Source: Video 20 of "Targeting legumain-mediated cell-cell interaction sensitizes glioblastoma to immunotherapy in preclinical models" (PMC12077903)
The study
The authors examine legumain (LGMN), a protease found in tumour-associated macrophages, using cultured macrophages, glioblastoma cells and mouse models, and test signalling pathways that might act with it.

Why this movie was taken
It belongs to a set of four (Videos 20-23) on the movement of human THP1 macrophages given LGMN recombinant protein with or without the STAT3 inhibitor WP1066 or the GSK3β inhibitor AR-A014418. Which condition this file shows is not labelled; by its position as first of the set it may be the untreated control, but this is unsure. Cells were in a 96-well plate in an Incucyte live imaging system, imaged every 15 min for 24 h (97 frames). Cells appear in grey without a described fluorescent marker; the coloured circles and lines are an overlay, presumably from the TrackMate tracking software. The colour code is not explained, but colour changes from left to right across the field. Single panel; no clock or scale bar.

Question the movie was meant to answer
How do THP1 macrophages move in this condition, and how fast, for comparison with the other treatments?

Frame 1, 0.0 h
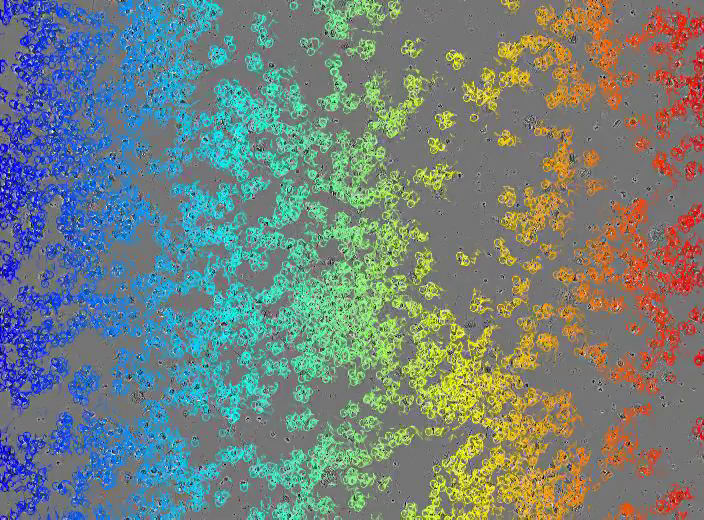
These are THP1 cells, a human monocytic leukaemia line that is usually differentiated into adherent macrophages before assays like this one; the background does not say how that was done here. Macrophages of this kind move by pushing out actin-rich protrusions, gripping the substrate through adhesions and contracting the rear with myosin. Legumain is an asparagine-specific protease, mainly lysosomal but also secreted, so protein added outside the cells could act on surface receptors or matrix. The inhibitors ask whether STAT3 or GSK3β carries such a signal to the motility machinery. Which treatment this well received is unknown.

At the start, the macrophages are already settled in dense patches and small clusters separated by bare substrate, with only a few isolated cells. This uneven spread probably reflects seeding and cell–cell adhesion, and nothing shows a wound edge or an imposed attractant gradient. The overlay hides most outlines, so polarity and protrusions cannot be judged. Small clusters often carry three to five overlapping circles packed around one dark centre, so a single spread cell may have been detected several times and circles should not be counted as cells. Short, tangled lines already hug the clusters; in a first frame they can only show positions still to come, and their shortness suggests local wandering over the stretch of time they display. The overlay's colour follows position across the field, so it should not be read as speed or activation.

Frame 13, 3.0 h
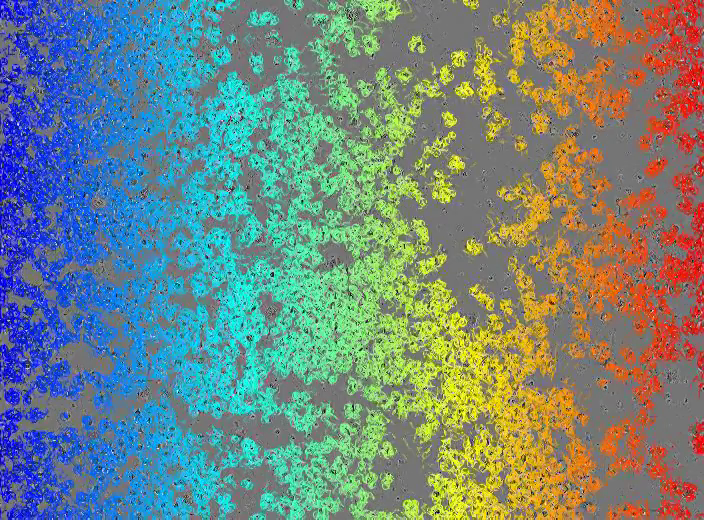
The macrophages are redistributing locally over these three hours. Neighbouring clusters join into more continuous patches and narrow gaps fill gradually, so the unmarked ground falls from about 44% to 27% of the field. Both halves gain similar amounts of cover; this removes about half of the bare ground in the crowded half and about a third in the sparser half, where the larger clearings shrink at their margins but persist. With gaps closing from several sides and no shared direction evident, the cells seem to be exploring nearby substrate by random crawling rather than following a gradient. Spreading as adhesions and lamellipodia form, or late settling of cells from the medium, could add to the coverage. Division is an unlikely main cause in so short a time, especially if the cells were differentiated.

Part of the filling is probably drawn rather than biological: lines thicken around cells as a limited track window fills with past as well as coming positions, and more spots may be detected. The three companion wells also gain cover fastest in the first two hours. Speed therefore cannot be judged from coverage, and nothing here identifies the treatment.

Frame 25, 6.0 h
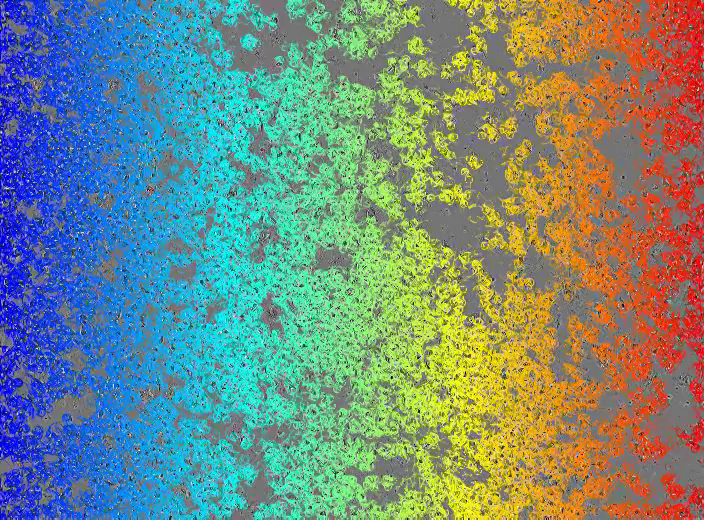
The macrophages keep spreading into open substrate, gradually and without a burst. The large clearing narrows from both flanks as the denser patch on one side extends into it and small clusters on the other side reshape and link up. One isolated cell or small cluster in this clearing stays almost in place for about two hours, fitting local probing with little net travel. Advance from opposing margins again argues against a shared gradient; random crawling, perhaps biased outward by contact repulsion, would suffice.

The crowded patches do not visibly thin as the gaps fill, so dispersal alone is a weaker explanation than I first suggested. Cell flattening, late attachment, entry from outside the field or more detected spots probably contributes. A few small gaps inside the dense region persist throughout; the cells may be jammed around them, or untracked clumps or debris may occupy them. Coverage still cannot give speed or reveal the treatment.

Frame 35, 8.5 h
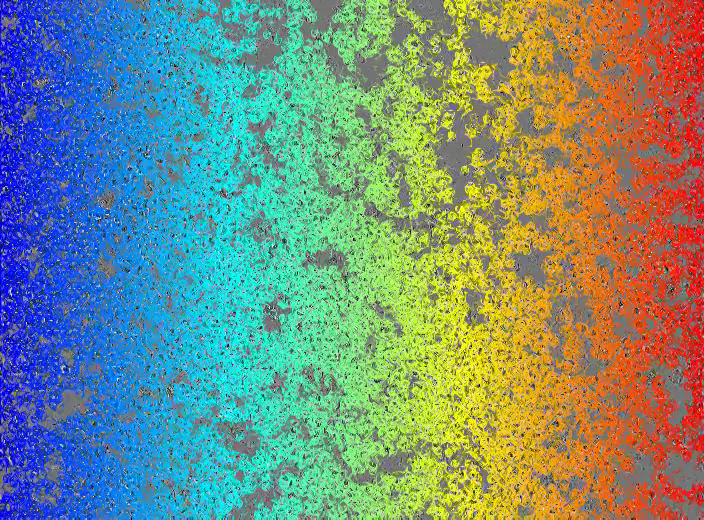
The macrophages are now linking across the larger clearings, turning separate patches into a nearly continuous but still porous sheet. The diagonal channel between the two dense populations is crossed by about 8 h. A pocket in the sparser half is invaded from several margins and broken into fragments, while a smaller gap nearby barely changes. Such uneven closure, with no common heading, suits local random crawling: whether a gap fills probably depends on which neighbouring cells extend protrusions and gain traction there. A well-wide attractant gradient remains unnecessary.

Small breaks also appear inside parts of the formerly solid patches, so my earlier statement that crowded areas do not thin needs softening; some cells may be leaving them for open substrate. The change is modest, and track tails can mark ground a cell has already left, so dispersal, cell flattening and late attachment cannot be separated. Several older gaps still persist, which favours local obstacles or poorly mobile cells, but neither is proven.

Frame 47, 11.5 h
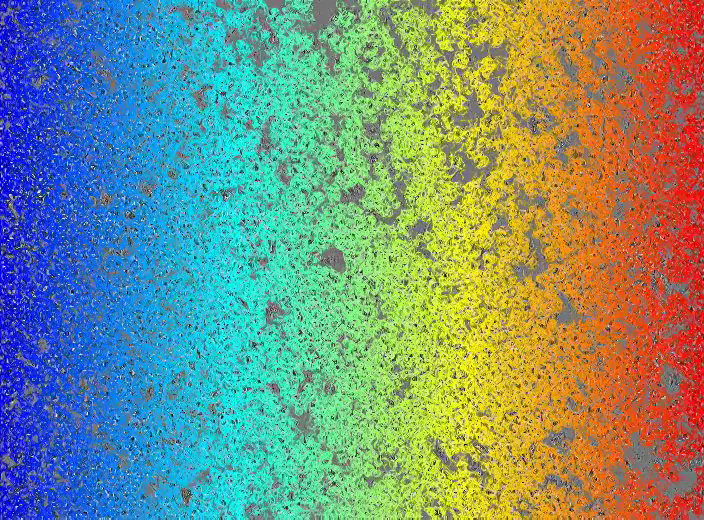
The macrophages continue to level out their density, and they now open gaps as well as close them. In the sparser half, small clusters inside the largest clearing join its flank by about 9.5 h, narrowing it to a slit that is bridged into fragments by 11.5 h. The smaller gap nearby holds until roughly 10.5 h and then is invaded quickly, so I was too ready to suggest an obstacle or poorly mobile cells there; its neighbours may simply not have turned into it sooner.

Meanwhile, new breaks appear in previously covered ground, including the lower centre and the lower sparser side. This turnover strengthens the case for cells leaving one place to occupy another, although track tails expiring could also expose ground. Curled tracks around the remaining clearings fit frequent turning and low persistence. One central gap changes shape but stays put, so a local barrier remains possible there. Neither speed nor treatment can be read from this.

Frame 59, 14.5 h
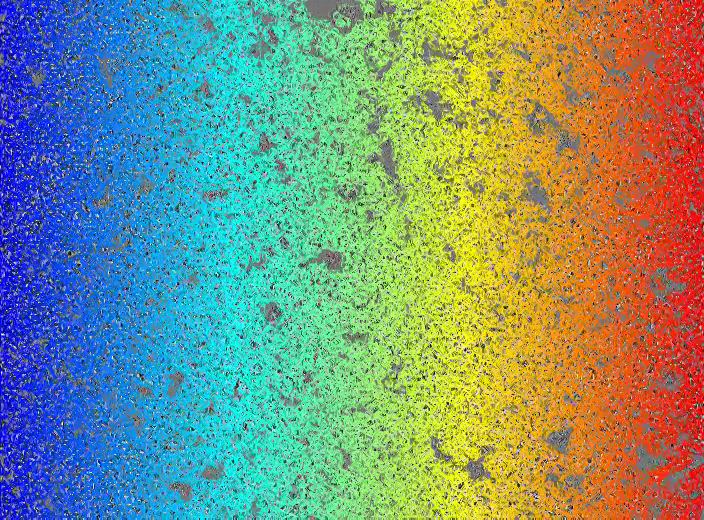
The macrophages approach an even spread, and the sparse half now nearly matches the crowded half. The last cluster of clearings there breaks into small holes by about 13 h and is largely filled by 14.5 h, while the big clearing near the lower corner shrinks and fragments more slowly. A narrow diagonal cleft between the two populations lengthens around 12.5–13 h, then closes by about 14 h.

Gaps also still form: one opens in the sparser half at about 13 h and widens to 14.5 h within ground that had been covered. Opening and closing side by side fits continual random crawling with neighbour exchange, and as free space runs out, contacts probably make cells turn more often.

The central gap and a smaller one beside it barely move, and both contain grainy texture rather than smooth bare substrate. This favours untracked cell clumps or debris over empty ground, though the overlay prevents certainty. Neither speed nor treatment can be read from this spread.

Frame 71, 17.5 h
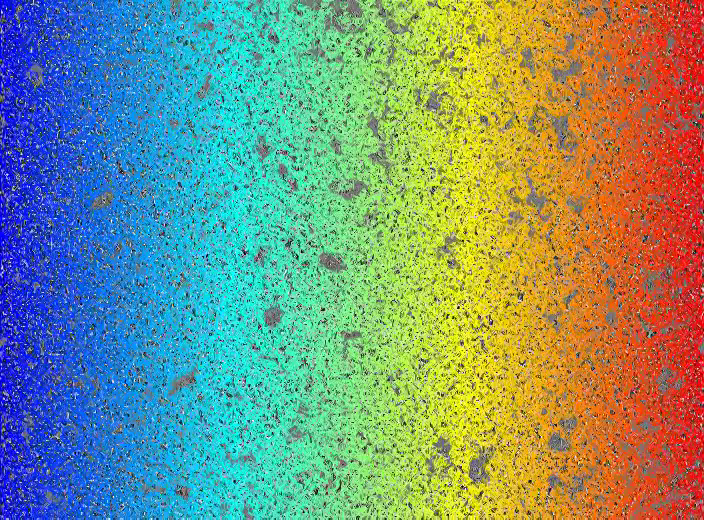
The macrophages seem to be nearing a dynamic steady state, in which cells keep exchanging places while overall coverage changes little. In the sparser half, two neighbouring gaps merge by about 16.5 h as the cells between them move off, and the joined gap is then partly reoccupied from one side. A second gap sends branches between cells until about 16 h, then is broken into fragments by 17.5 h, while a small new gap opens beside it. The last large clearing, at the upper margin, fills slowly.

Gaps thus come and go within a few hours with no shared direction, as expected of crowded, low-persistence crawling. Expiring track tails could still account for some of the openings.

The central gap loses its side extension and becomes a compact, grainy oval, and its smaller neighbour stays put. This strengthens the case for untracked clumps or debris, with cells packing around them. Clumps of poorly adherent or dying cells are possible, but the frames cannot show this.

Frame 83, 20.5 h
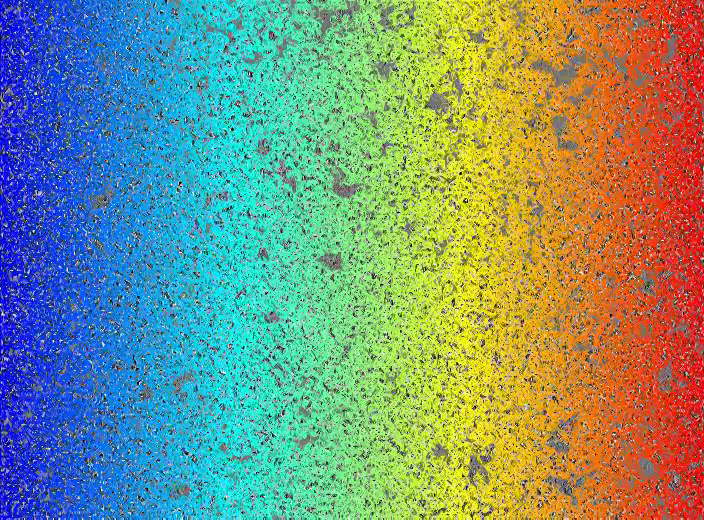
The macrophages stay close to the steady state described earlier: cells still exchange places locally, but total coverage changes little, with only about 1% of the field unmarked. In the formerly sparser half, one branched gap shrinks through 18.5 h, stretches again into a long cleft by about 19.8 h and is mostly occupied by 20.5 h. The gap above it keeps its place and angular outline, while another, nearer the top, extends sideways. Neighbours under similar crowding thus behave differently, again fitting low-persistence crawling without a shared heading.

At 19.0 h, in one frame only, gaps seem to fill across the whole field, and by 19.25 h they are back in the same places; a weaker dip follows at 20.0 h. Cells would hardly enter and leave so synchronously within 15 minutes, so spot detection probably changed briefly, perhaps with focus. I therefore gave too much weight to some earlier brief openings and closings as cell turnover; only changes lasting several frames are good evidence.

The grainy central gap persists through this, but its smaller neighbour shrinks to a remnant, weakening the case for a fixed clump there; cells may be creeping over or displacing it. Above the central gap, a wider gap also holds its place.

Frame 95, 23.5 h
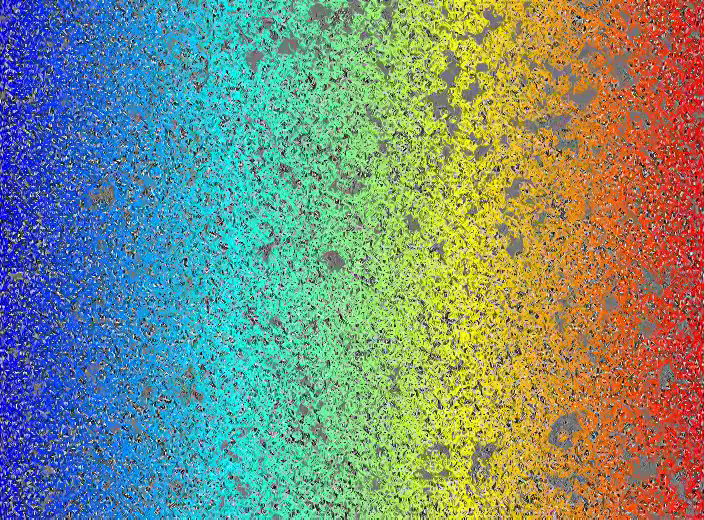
The macrophages may be loosening slightly rather than holding the steady coverage I described, but much of the apparent thinning is probably drawn. Marked ground falls from about 91% to 79% of the field, almost equally in the crowded and the formerly sparser half, and the three companion wells also lose marked area from about 22 h. Lines already present in the first frame show that the track window looks ahead, so it must shorten near the movie's end and uncover ground in every well. The decline here begins earlier, near 20.3 h, so a real change in the cells may add to it.

The clearest candidates for real open ground lie in the formerly sparser half and have a smooth floor. Near the upper margin, the angular gap spreads from about 21.5 h into a chain of clearings that lasts to 23.5 h. Farther in, a small clearing appears by about 22.5 h and grows into a compact oval, and a curved cleft near the lower corner persists around a small group of cells. Cells could be moving off or drawing together there, without a shared heading, although these places may have been empty earlier beneath track lines.

The grainy central gap stays put, while the larger gap above it is filling with dark and bright cell-like texture that carries few markers. There, cells seem to be present but untracked, so a missing marker is not always a missing cell. Speed needs the track measurements, and the treatment remains unidentified.

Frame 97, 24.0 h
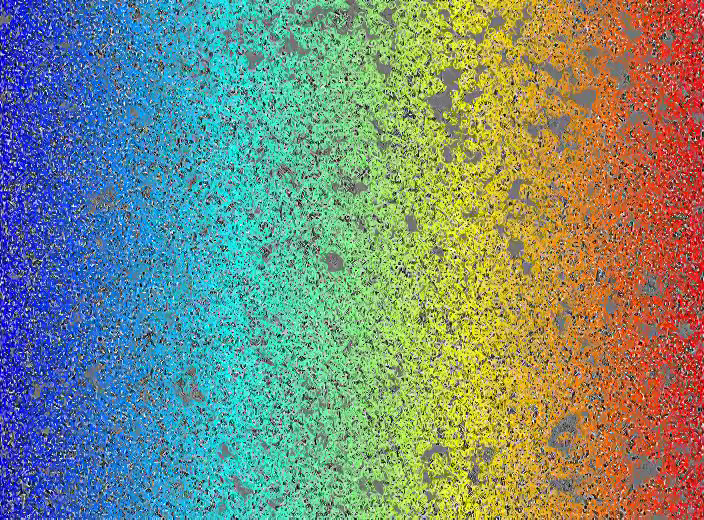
The macrophages barely rearrange in this last half hour, which is only two imaging intervals. In the formerly sparser half, the chain of clearings near the upper margin keeps its place while its links shift slightly, and the curved cleft near the lower corner still surrounds its small group of cells. Another small group nearby is nearly ringed by open ground at 23.8 h, but the ring is partly broken by 24.0 h, too brief to call cell departure. The grainy central gap stays put. Markers still thin a little in both halves, and the companion wells thin at the same moment, as expected if the track window has run out of future positions to draw. The late loosening is therefore weak evidence for cells leaving.

The first and last frames are the fairest pair, because each can show tracks in only one time direction. Between them, marked ground rises from about 41% to 78% and unmarked gaps shrink from about 44% to 3%, so the filling is not just a change in the displayed window. Over 24 h, the movie supports local crawling that evened out an initially patchy population, with no shared heading visible. Late attachment, cell flattening, proliferation and more detected spots may have contributed. Neither a calibrated speed nor any legumain, STAT3 or GSK3β effect can be judged without the track measurements and a labelled companion set.

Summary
THP1 macrophages generally crawl by actin-driven protrusion, adhesion and rear contraction, and added legumain might act on this through surface receptors or matrix. The tracking overlay hides that machinery here, so the movie shows mainly how the population rearranges. At 0 h the cells sit in patches and small clusters, and about 44% of the field is unmarked ground. By 6 h this is about 15%: the crowded half is nearly continuous, and the clearings in the sparser half narrow from several sides. By 14.5 h coverage is almost even, with under 2% unmarked. From then to about 20 h, gaps open and close locally while total coverage changes little. A field-wide filling in the single frame at 19.0 h was probably a detection change. After about 20.3 h marked ground falls in both halves, but the companion wells also lose marked area over the last two hours, so much of this is probably the track window running out. Some smooth clearings in the formerly sparser half may be real. No shared heading appears, which fits low-persistence random crawling. Late attachment, flattening, cells entering the field, proliferation and more detected spots could also have raised apparent coverage.

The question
The movie answers the question partly for how the cells move, and only roughly for how fast. Clearings are occupied from opposing margins, and later rearrangement has no common direction. In the first 6 h, 22 isolated clusters could be followed: after subtracting a small shift of the whole field, their typical net displacement was about half a marker-circle diameter in two hours, with no clear mean heading. Their squared displacement rose roughly in proportion to time, as for a random walk. This sample favours slow, well-separated clusters, and once the field is dense individual paths cannot be followed. There is no scale bar, so this cannot be turned into a calibrated speed, and coverage is not speed. The condition is unlabelled. The three companion wells start with about 19% of the field marked against 41% here, so crowding as well as treatment could alter their movement; any effect of legumain, WP1066 or AR-A014418 needs labelled track measurements matched for density.

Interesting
1. Clusters gave way to an even spread by 14.5 h. Contact repulsion could drive cells outward, but so could random crawling, late attachment or proliferation. I am fairly sure of the evening-out, because the first and last frames show it too, and unsure of its cause. Circles cannot settle it, since one cell may carry several. Sparse nuclear labelling with cell counts, after washing off unattached cells, would separate these.

2. A grainy gap near the centre stays put from 6 to 24 h while its outline shrinks and changes, and its texture is rougher than that of most of the smooth bare clearings. It may be an untracked clump, flattened undetected cells, dying cells or debris that macrophages pack around without clearing. Persistence is clear; identity is a guess. Raw phase images with a death dye and a phagocytosis reporter would test it.

3. Unmarked ground increased after about 20.5 h, from about 1% to 3% of the field. The shortening track window explains part of it, and some patches still hold cell-like texture without markers. Only the smooth clearings in the formerly sparser half suggest cells drawing together, leaving or dying, and my confidence that this is biological is low. Longer imaging without the overlay, with viability dye and medium replacement, would help.

